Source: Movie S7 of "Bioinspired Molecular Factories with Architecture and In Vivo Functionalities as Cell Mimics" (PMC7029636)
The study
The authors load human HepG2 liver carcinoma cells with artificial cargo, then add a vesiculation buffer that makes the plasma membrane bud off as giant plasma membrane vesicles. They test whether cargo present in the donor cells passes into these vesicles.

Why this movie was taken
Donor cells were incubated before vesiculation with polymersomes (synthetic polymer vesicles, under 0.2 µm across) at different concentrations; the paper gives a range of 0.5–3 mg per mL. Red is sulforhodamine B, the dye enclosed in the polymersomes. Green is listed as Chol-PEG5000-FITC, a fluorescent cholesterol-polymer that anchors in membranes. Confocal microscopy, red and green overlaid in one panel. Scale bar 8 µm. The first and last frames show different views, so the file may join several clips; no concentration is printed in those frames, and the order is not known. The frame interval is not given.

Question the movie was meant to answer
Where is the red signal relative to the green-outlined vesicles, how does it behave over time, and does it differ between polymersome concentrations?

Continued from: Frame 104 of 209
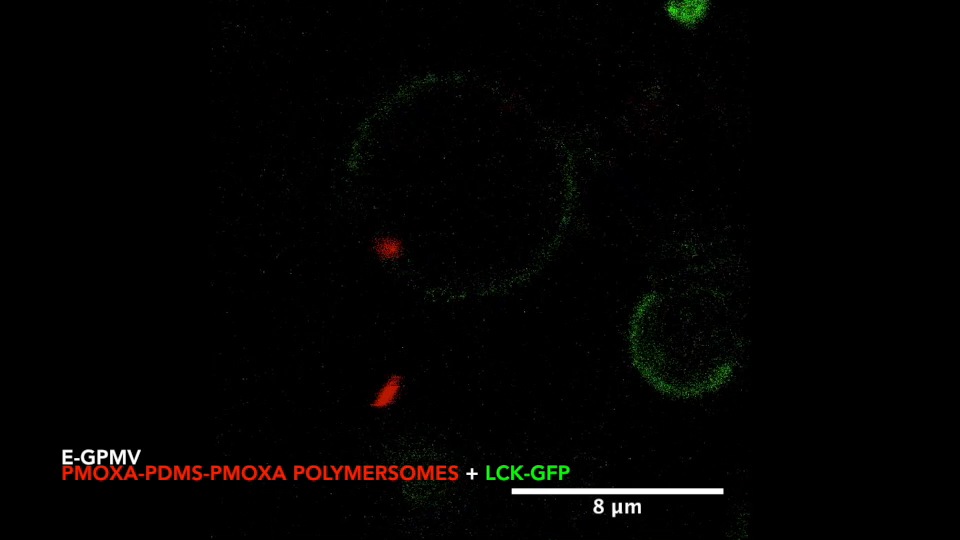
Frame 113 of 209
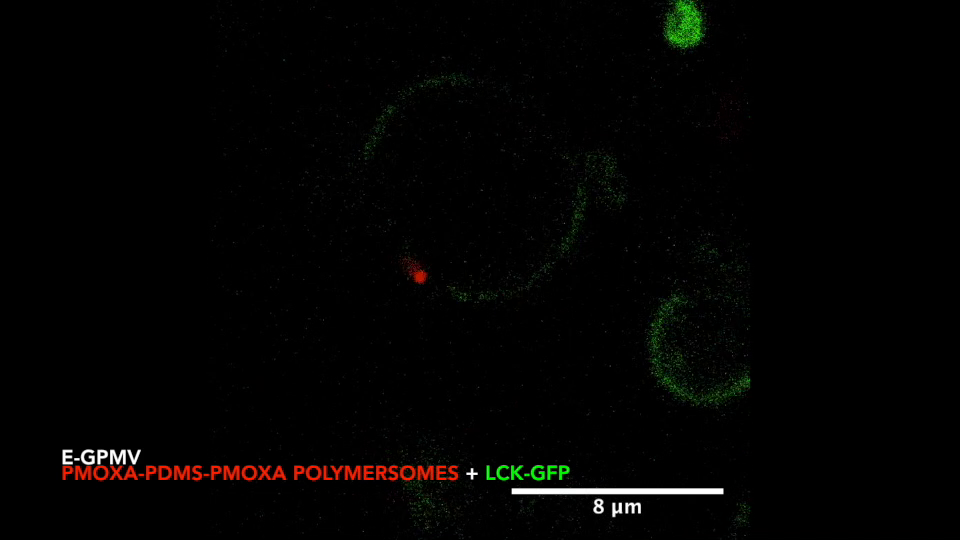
The lower polymersome cluster first travels with its vesicle, then slips along the membrane, as loosely held cargo would. In the first of two new scans it keeps its sector while the vesicle drifts about 0.9 µm. In the second it moves about 20° back around, although the vesicle shifts only partly back and the LCK-GFP arc ends beside it separate rather than turning together. Rotation therefore explains this step less well than I proposed last time.

The cluster now resolves into a compact, bright spot almost on the rim's implied line, with a dimmer tail just inside, the same arrangement seen once before. That suggests a persistent pair of particles turning through focus. The outside cluster has vanished, so it could instead have docked here, but no approach is visible.

The upper cluster returns faintly in its former sector, about 0.6 µm inside, then fades, probably out of focus. The LCK-GFP cap at the shoulder sharpens into a lobe still attached where the arc ends, further around than before. It has been carried with the arc and the upper cluster's sector, which supports one slowly rotating vesicle with a small vesicle stuck to it. The lumen still shows no dye.

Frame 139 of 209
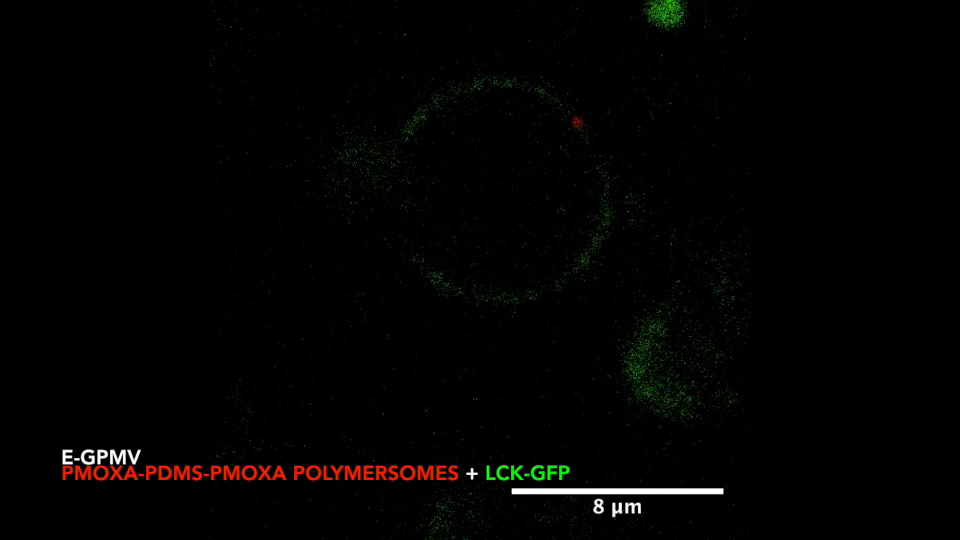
The lower polymersome cargo still moves with its vesicle while creeping along the membrane, and it now behaves like a loosely held pair. The bright spot and its dimmer tail persist for several scans, first with the tail pointing along the rim, later inward. Two joined particles turning through focus explain this better than motion blur. As the vesicle drifts about 1 µm, the pair shifts roughly 20° around, dims, brightens, then disappears, probably out of focus.

Across the vesicle, a faint sulforhodamine B trace sharpens into a compact cluster just inside the rim, then lies almost on the LCK-GFP line. It is probably the returning upper cluster: it lies 15–25° further around than when last seen, still in the LCK-GFP gap, which has itself moved around in the same direction. Both cargoes therefore advance with the vesicle's slow rotation over this stretch, although the upper one steps back about 10° in the last scan, so it also slips. Faint sulforhodamine B outside that rim remains visible as the cluster sharpens, so no entry is shown.

The neighbour's crisp rim becomes a broad patch, probably because it moved axially. The lumen stays dark, with no sign of dye release.

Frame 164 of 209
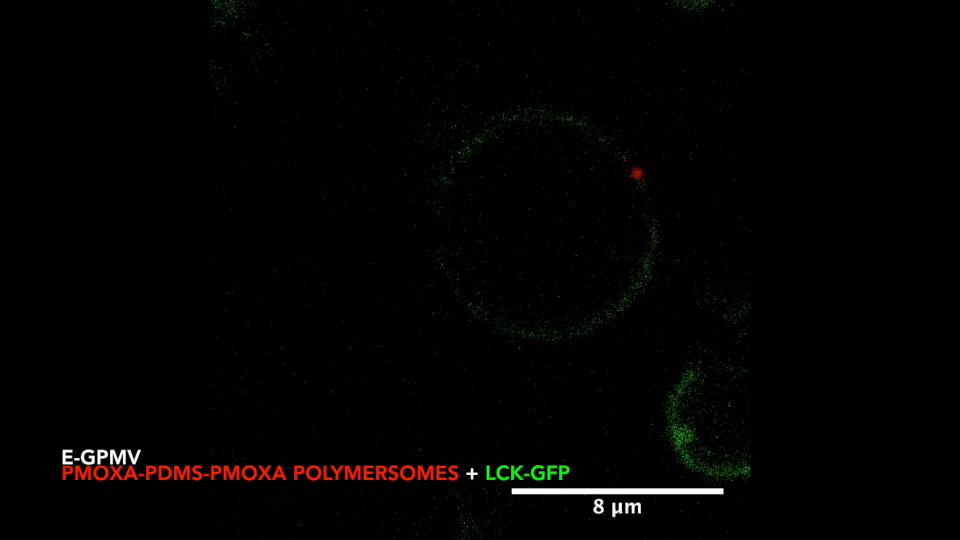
The upper polymersome cluster now stays sharp in seven successive scans and behaves as cargo confined to a shallow layer at the membrane. The vesicle drifts about 2 µm and the cluster goes with it, sliding roughly 20° around the rim and then returning almost halfway. Its centre stays about 0.1–0.3 µm inside the middle of the LCK-GFP line and is not seen beyond it. This reversal looks more like jiggling on a loose tether, or diffusion just under the membrane, than steady rotation alone. The persistent inward offset only weakly favours the inner face, because it is close to optical resolution.

In one scan a faint sulforhodamine B trace shows about 0.4 µm inside the opposite rim, possibly the lower pair passing near focus further around. A diffuse haze hovers about 3–4 µm outside the vesicle for several scans and then goes, probably cargo below or above focus rather than released dye. The lower neighbour shrinks to a faint ring and then sharpens into a crisp LCK-GFP arc, while our vesicle keeps its diameter. That supports axial movement of the neighbour itself, not a shared focus shift. The main lumen remains dark.

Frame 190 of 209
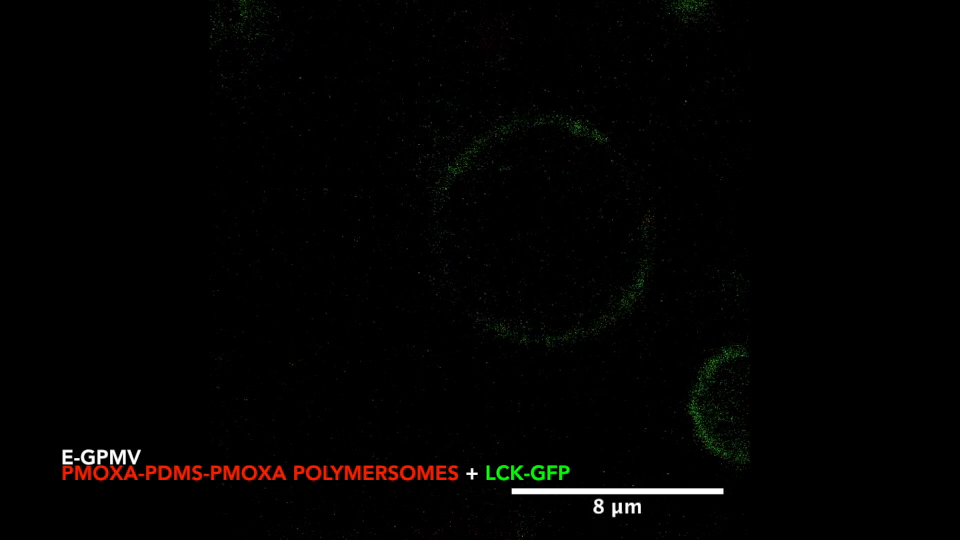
The upper polymersome cluster keeps creeping along the membrane, then slips almost out of the optical section. It slides roughly 1 µm, or 15°, around the rim in two scans while its vesicle drifts little, and dims to a faint trace just inside the rim's implied line. It is absent from the next two scans, and a trace only just above noise shows on the rim in the last two, about 10° further around. Gradual fading and a faint return beside the membrane fit loosely held cargo passing above or below focus on a curved surface better than bleaching or loss. The lumen stays dark and no compact cluster appears outside, so neither dye release nor escape is seen.

A hazy LCK-GFP body on the other side of the vesicle brightens against its rim and fades within a few scans, as a separate small vesicle bobbing through focus would; it is not the cap that turned with the membrane earlier. The lower neighbour moves about 1 µm away and loses its bright rim patch. That patch was therefore probably an overlapping or attached membrane rather than a stable LCK-GFP domain.

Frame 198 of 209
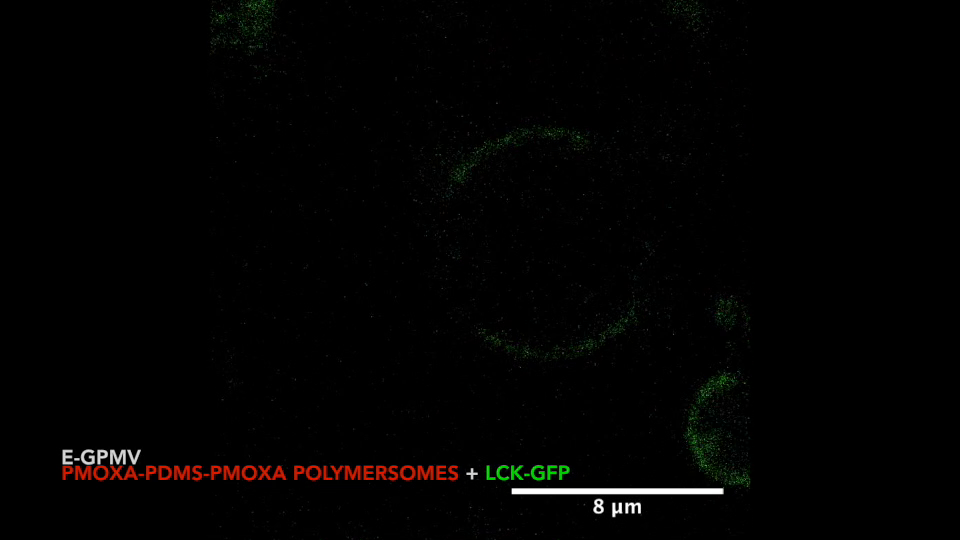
The upper polymersome cluster probably persists at the membrane just outside the focal plane. A faint sulforhodamine B trace on the rim's implied line is stronger than in the preceding scan and about 1 µm from where it lay. The vesicle drifts about 0.4 µm the same way, so drift explains part of the step and rotation, slippage or tilting could supply the rest. The brightening argues against bleaching, although the trace could be another particle. It lies in the LCK-GFP gap between the two arcs, so its side of the membrane remains unresolved. In the next scan it is lost again; only the caption is fading, so the cargo has probably left focus.

A faint haze about 3 µm outside also goes, probably cargo out of focus. The small LCK-GFP body beside the lower neighbour comes back into view, and both then shift about 1 µm together while our vesicle hardly moves, suggesting attachment or local flow. The neighbour's inner patch also returns, which fits overlapping membrane crossing focus. The lumen shows no dye.

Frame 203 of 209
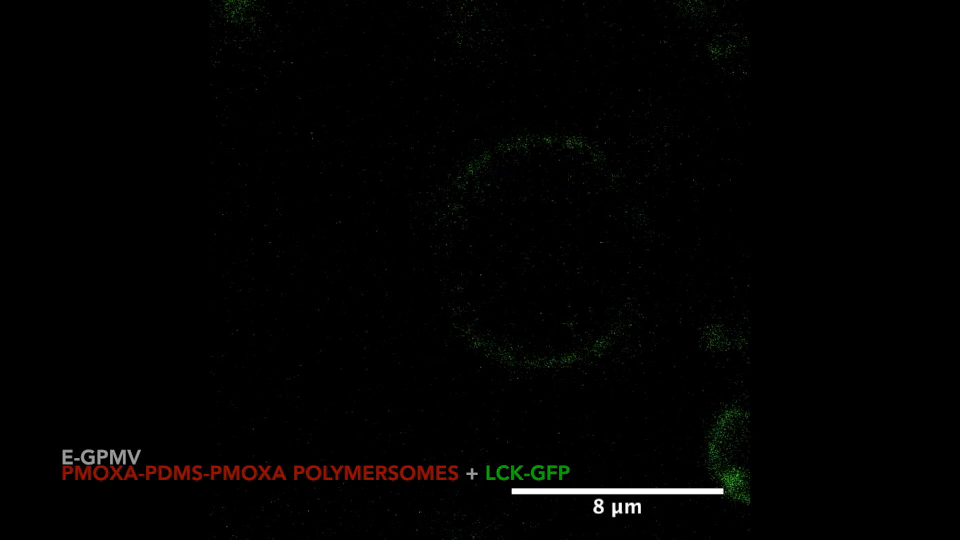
The vesicle stays intact and drifts only about 0.4 µm in the one new scan; until then the same scan repeats, so those frames add nothing about cargo movement. Its LCK-GFP rim dims slightly with the new scan, not gradually with the caption, so a small change in focus is the likelier cause and protein loss is not shown.

A very faint sulforhodamine B tint lies near the rim's implied line, beyond the end of the upper LCK-GFP arc. It is close to the noise and about 2 µm back around the rim from where the upper polymersome cluster was last traced, so it is weak evidence for that cluster. The lumen shows no dye filling.

The lower neighbour moves about 1.5 µm, and the small LCK-GFP body beside it moves about 1 µm in a broadly similar direction. Their unequal steps fit local flow or a loose link better than firm attachment. The neighbour's LCK-GFP patch sharpens while our vesicle's rim dims, so overlapping membrane has probably entered focus there.

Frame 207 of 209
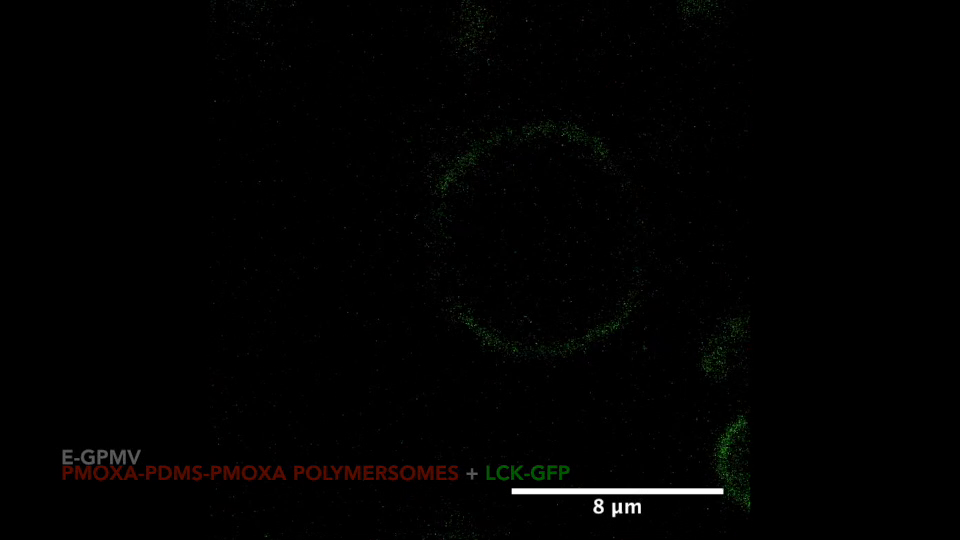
The vesicle remains intact and, in the single new scan, drifts about 0.5 µm as a whole. Its LCK-GFP rim brightens again, while the two gaps keep their sectors and narrow only slightly at the arc ends. Focus probably sets how far the arcs seem to reach, but LCK-GFP-poor sectors that belong to the membrane remain possible. The sulforhodamine B tint near the rim is now hardly above noise, which shows neither cargo loss nor escape. The lumen remains dark, so no leakage is apparent.

The lower neighbour sharpens into a plain LCK-GFP crescent without its bright patch, again fitting overlapping membrane that has left focus. The small body beside it opens into a curved band, probably a tiny vesicle tilting or rising into focus.

The scans show one main vesicle under one unlabelled condition, so they support long-lived, membrane-adjacent cargo, possibly at the inner face, but cannot test whether polymersome concentration matters.

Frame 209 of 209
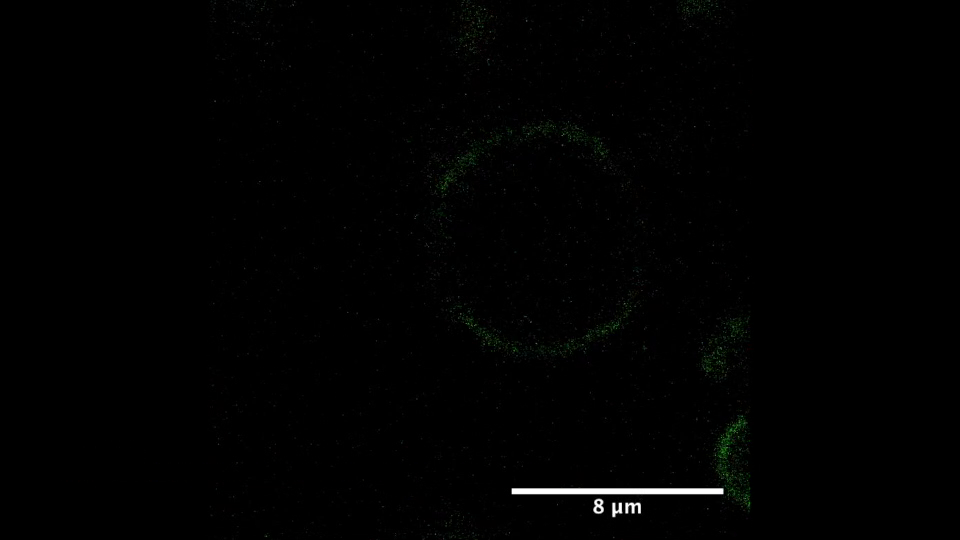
The vesicle and its neighbours show no new behaviour: the LCK-GFP arcs and background speckle repeat, so this is one held scan and says nothing further about cargo movement or loss. The caption vanishes completely while the rim hardly changes, so the dark lumen here is fair evidence against dye leakage.

Over the whole movie the vesicle turned slowly as it drifted. The upper sulforhodamine B cluster, the LCK-GFP gap around it and the small cap on the shoulder moved around in the same direction, the cluster by roughly 100° in all, so this cluster was carried by the membrane while bobbing up to about 0.5 µm inside it. The lower cluster or pair also kept to the rim but slid back and forth against that rotation, so it was held more loosely. Compact clusters and a dark lumen fit intact polymersomes, perhaps inherited from the donor cell, but neither their uptake route nor full enclosure was shown. No second condition appeared, so dose dependence remains untested.

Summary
Giant plasma membrane vesicles bud from chemically treated cells and can carry donor membrane proteins and cytoplasmic cargo. The caption names LCK-GFP as the rim marker, rather than the listed Chol-PEG-FITC. The frame interval is unknown, so times are frame numbers; each scan is held for four or five frames, giving 49 separate scans.

One vesicle, about 8.4 µm across, drifts about 6 µm, rotates slowly and stays intact throughout. At frame 1, two sulforhodamine B clusters lie 0.6–0.7 µm inside its implied rim. The upper cluster travels with the membrane: it, the surrounding LCK-GFP gap and a small cap on the shoulder move around in the same direction, the cluster by roughly 100° between frames 1 and 194. The lower cargo, apparently a pair, keeps to the rim but slides back and forth, about 2 µm in one scan (frame 10), and is lost by frame 139. Around frames 87–104, probable free cargo outside jumps 2–5 µm per scan, while rim cargo usually moves under 1 µm relative to the vesicle. The upper cluster fades by frame 173 and shows only as a faint trace at frames 186–194, probably out of focus. The lumen never visibly fills with dye.

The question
The movie answers this partly. Sulforhodamine B sits in discrete clusters at or up to about 1 µm inside the LCK-GFP rim (frames 1, 27, 53, 164). They move with the vesicle, rotate or creep along its membrane and pass in and out of focus. No appreciable dye leakage, burst or membrane crossing is seen. Compact, in-focus positions 0.5 µm inside the rim (frames 36, 44) favour enclosure, but incomplete rims and a single optical plane cannot exclude external attachment, especially since cargo also appears outside (frame 87). Concentration dependence is not answered: one main vesicle is shown under one unlabelled condition. The different first and last views are explained by drift, with no joined clips. The caption better matches the paper's description of GFP-Lck vesicles stored for seven days at room temperature (listed one number earlier), and some neighbouring files are shifted by one number. If so, this movie tests stability, not dose, and its compact clusters and dark lumen would fit polymersomes that stayed intact; this is a guess.

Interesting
Cargo stays near the membrane and is not seen crossing the central lumen. In the paper's DSPS liposome movie, spots roam most of one vesicle's lumen, so confinement is not general to these vesicles. In another of its polymersome movies clusters also hug the rim, and where soluble GFP fills the lumen some straddle or protrude past its edge. Cargo here could be tethered inside to residual structures, such as the membrane nanotubes found in some such vesicles [PMC8564416], or stuck outside. Confidence is high for the association and low for its cause and side. Three-dimensional tracking and a membrane-impermeant quencher would separate these.

The clusters are about 0.4–0.9 µm wide at half height, and one looks like a persistent pair, although single polymersomes are under 0.2 µm. They could be aggregates or packed endosomes that budded with the membrane. Confidence is moderate that they contain several polymersomes, allowing for blur, and low on packaging. Rab5 or LAMP1 labelling and correlative electron microscopy would test it.

The LCK-GFP gaps persist and turn with the vesicle: the upper one moves around with the cluster inside it, so that the arcs lie at the sides at frame 1 and at top and bottom at frame 209. A pattern fixed to the membrane, such as LCK-GFP-poor patches, explains this better than weak signal alone, though tilt and focus alter gap width. Confidence is moderate for rotation and low for domains. A second, uniform membrane dye, z-stacks and temperature changes would distinguish them.

